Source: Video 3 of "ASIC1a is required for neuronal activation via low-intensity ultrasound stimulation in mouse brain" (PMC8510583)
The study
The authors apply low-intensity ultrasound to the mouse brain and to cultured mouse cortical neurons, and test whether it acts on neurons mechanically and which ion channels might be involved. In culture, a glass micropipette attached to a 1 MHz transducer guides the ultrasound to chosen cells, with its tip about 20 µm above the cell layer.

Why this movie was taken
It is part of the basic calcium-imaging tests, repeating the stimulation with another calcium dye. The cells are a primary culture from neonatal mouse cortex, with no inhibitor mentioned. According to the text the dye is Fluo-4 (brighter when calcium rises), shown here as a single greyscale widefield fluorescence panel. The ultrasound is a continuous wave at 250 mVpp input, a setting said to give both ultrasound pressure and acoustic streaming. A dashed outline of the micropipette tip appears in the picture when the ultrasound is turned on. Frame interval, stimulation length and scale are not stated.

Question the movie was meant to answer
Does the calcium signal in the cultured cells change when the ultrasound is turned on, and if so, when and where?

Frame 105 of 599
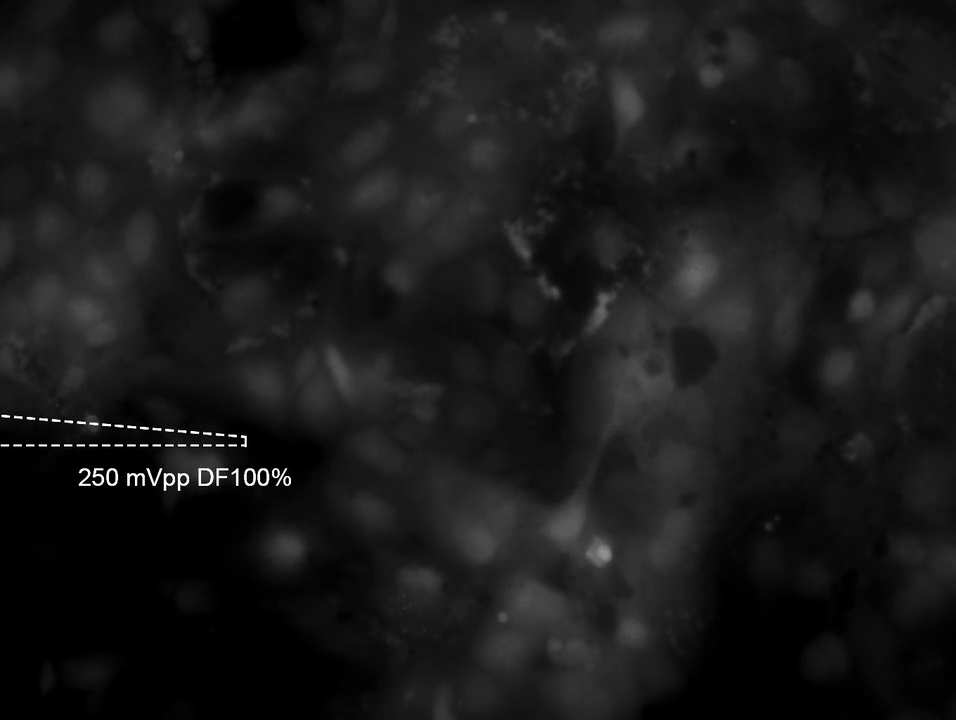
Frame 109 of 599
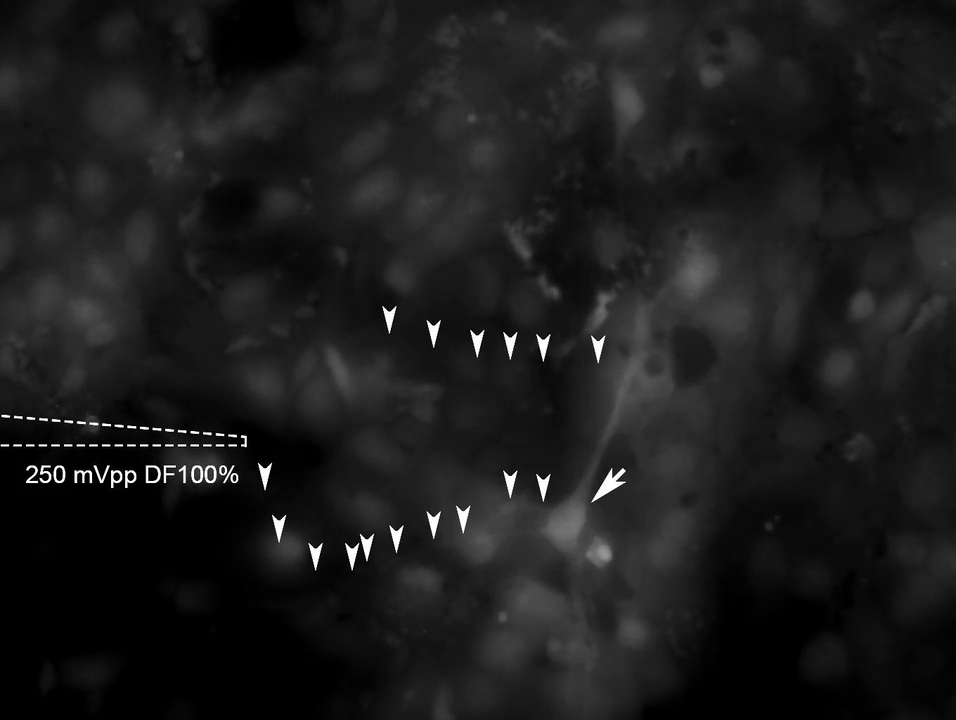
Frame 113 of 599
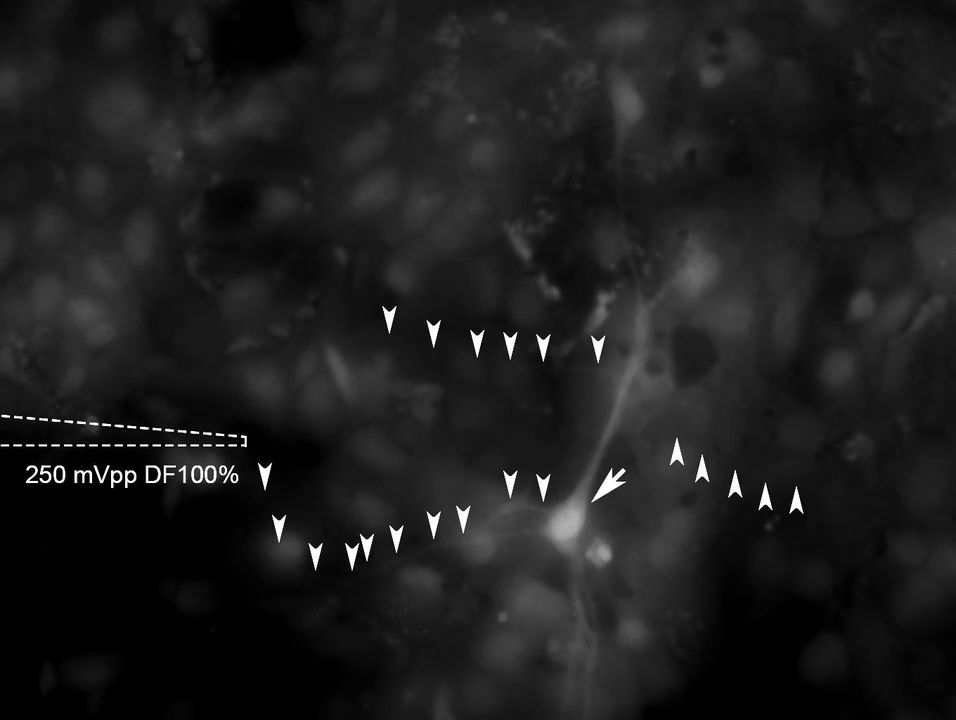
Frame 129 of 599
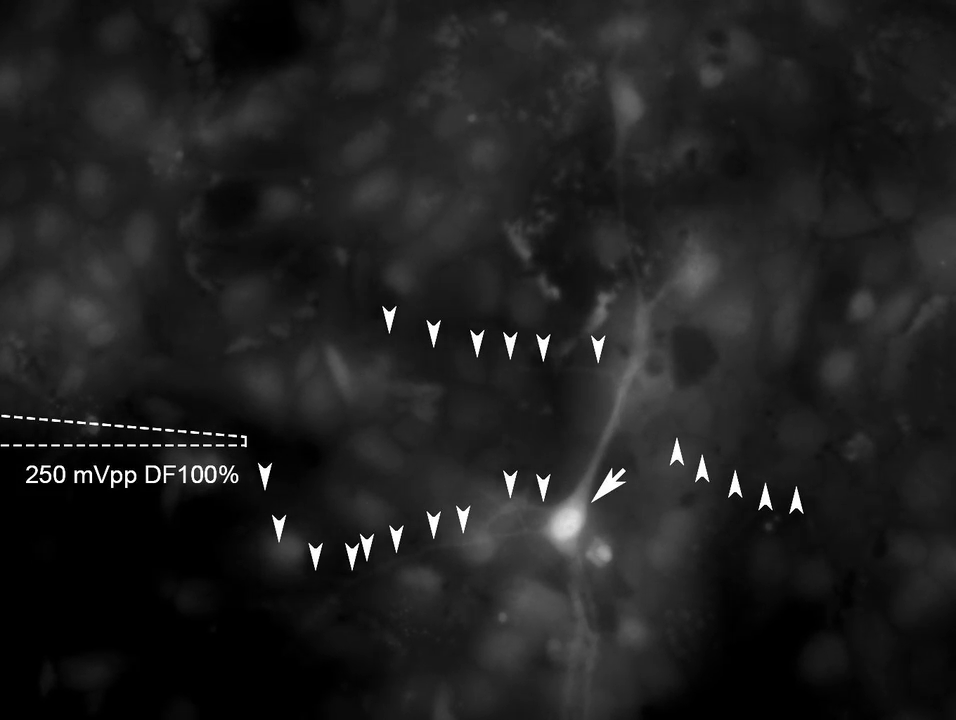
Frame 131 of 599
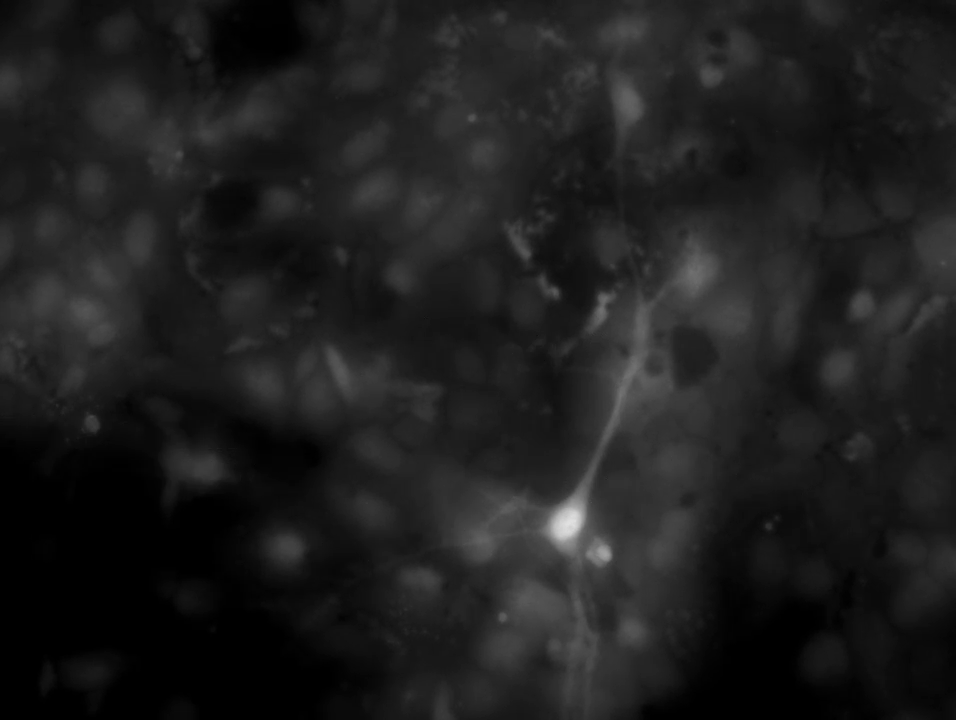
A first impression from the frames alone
A remote neuron responds while somata nearer the force do not, and one of its neurites reaches the disturbed edge. Seen: one soma and its arbor brighten strongly, while the rounded and irregular cells closer to the tip show no cell-shaped rise. A thin neurite from the responder becomes traceable toward the edge of the cell-poor area, where material moved from frame 102. Known: axons and dendrites can initiate or carry excitation over long distances. Inference: the mechanically sensitive site may be a thin neurite and not the soma, so the effective target would depend on arbor geometry more than soma distance. Channel content, excitability, cell type (the quiet cells may be glia) or coincidence could also explain it.

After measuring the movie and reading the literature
Distant neuron responds; the neurite trigger remains unproven
In one ultrasound trial, a single neuron whose cell body lay far from the pipette lit up while 56 of 58 bright spots nearer the tip stayed flat, and one of its thin branches ran back to about half that distance from the tip, but the movie cannot show whether that branch, the cell body or the cell type decided the response.

What cannot be decided comes first. The claim that a neurite is the sensitive site needs aimed stimulation of a traced neurite against its soma, a local sodium-channel block, cell markers and repeat trials. None exists here: this is one neuron in one trial.

The observation itself is real. About four real frames after the pipette outline appears, one pyramidal-like neuron rises from 81 to 201 grey levels, and its arbor lights up from frame 108. Its soma is 329 px from the tip. Of 58 other segmented spots nearer the tip, 56 change by 3 units or less, against 78 in the responder; of the other two, one lies on the responder's arbor and one is a dim object in a clipped area. Pre-stimulus excursions reach 3.8 units, so small responses could be missed.

A thin process from this neuron comes within 173 px of the tip along the edge of the cell-poor area. Displacement of several pixels is seen only in debris beside the pipette, so the process 'reaches the disturbed edge' only loosely. The authors' arrowheads continue to the tip, but the last part of that route has no signal above the null in this file.

Timing does not help. Compartments rise in the same real frame, with no gradient from the tip side inwards; a spike started anywhere would look alike at about 0.2 s per frame.

Video 2 cuts both ways. Clear responders lie at 205, 208 and 254 px, so somata nearer than 329 px can respond. Yet 0 of 21 spots within 150 px pass the cut, although brightfield shows neuron-like cells near the tip, and three cells at 129-196 px are displaced and only modestly brighter. The earliest and brightest cell is 504 px away, with a process on the tip side. This weakens a pure cell-type account, and suits either a neurite site or a field that works best away from the tip. Video 1, the pressure-dominant control, shows no response.

My best reading remains cell type and excitability, at about even odds; a neurite site gets about one in five.

The paper marks soma and processes in the movie and measured both kinds of ROI, but none of the neuronal calcium figures opened compares distance or counts non-responders, and its cartoon places the force on the cell body. The brightfield panel captioned as Video 3 matches Video 2. Neurite-initiated mechanical excitation is proven in myenteric neurons; what remains new is a suggestive single cortical case.

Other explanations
(1) A neurite is the sensitive site (about 20%). For: a process at 173 px against 329 px for the soma; in Video 2 the first and brightest cell is the farthest responder and has a long process on the tip side; near-tip somata there are weak. Against or neutral: in Video 3 the measured compartments rise in the same real frame (distal tip chunk weakest); plateau fractions at 108 along the tip-side neurite, soma to tip, are 0.47, 0.35, 0.55, 0.58, 0.44, 0.34, 0.27, 0.36, 0.62, 0.14, other dendrites 0.44. No inward gradient, and a spike would cross the arbor within one frame, so order cannot decide. In Video 2, 36 of 39 blobs... beyond 450 px cannot be tested for neurites, and arbors were not traced there.
(2) The flow or pressure field acts directly on the soma, with weaker or masked responses close to the tip (about 20%, raised after). For: most Video 2 responders lie at 150-300 px. Against: no force measured at these distances.
(3) Synaptic drive from another or out-of-field neuron (about 7%). No presynaptic response seen.
(4) Coincidence (about 3%): no comparable event elsewhere in Video 3; Video 2 repeats the timing.
(5) Artefact: excluded for the bright neuron (no saturation, little drift); halo, masking and compression limit faint processes.

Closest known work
Nearest, opened (passages): PMC4569744, cultured myenteric neurons. Neurite probing fires spikes that invade the soma and other neurites; 45% (114 of 256) respond to neurite and 14% (13 of 96) to soma probing; local tetrodotoxin proves the origin. Same: neurite-first logic. Differs: enteric neurons, hair contact, proven site. Left as new: only a suggestive single case in a cortical neuron under ultrasound. PMC8789820, opened (passages): ultrasound excites cultured cortical neurons; synaptic blockers have little effect, TTX reduces it partly; no neurite-against-soma targeting in the passages read. PMC10988671, opened (passages): review covering neurite stretch and micropipette ultrasound; no neurite-sited ultrasound claim in the passages read. PMC11186759: abstract opening only, AFM with electrode arrays, differential mechanosensation in networks. Chu et al. 2021, the method paper: not opened.

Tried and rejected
My first statement that near somata in Video 2 (129-254 px) respond: narrowed, since those at 129-196 px are displaced and weak. First hand-drawn neurite path missed the process; retraced. Apparent lag of middle segments shrank after masking arrowheads. Arrow route's whole-path score above null (0.87 against 0.53) comes mainly from its first part. Large tile shifts at frames 104-128 vanish with the overlay. Some Video 2 peak values of 239-240 are overlay arrows, not cells, and were not used.

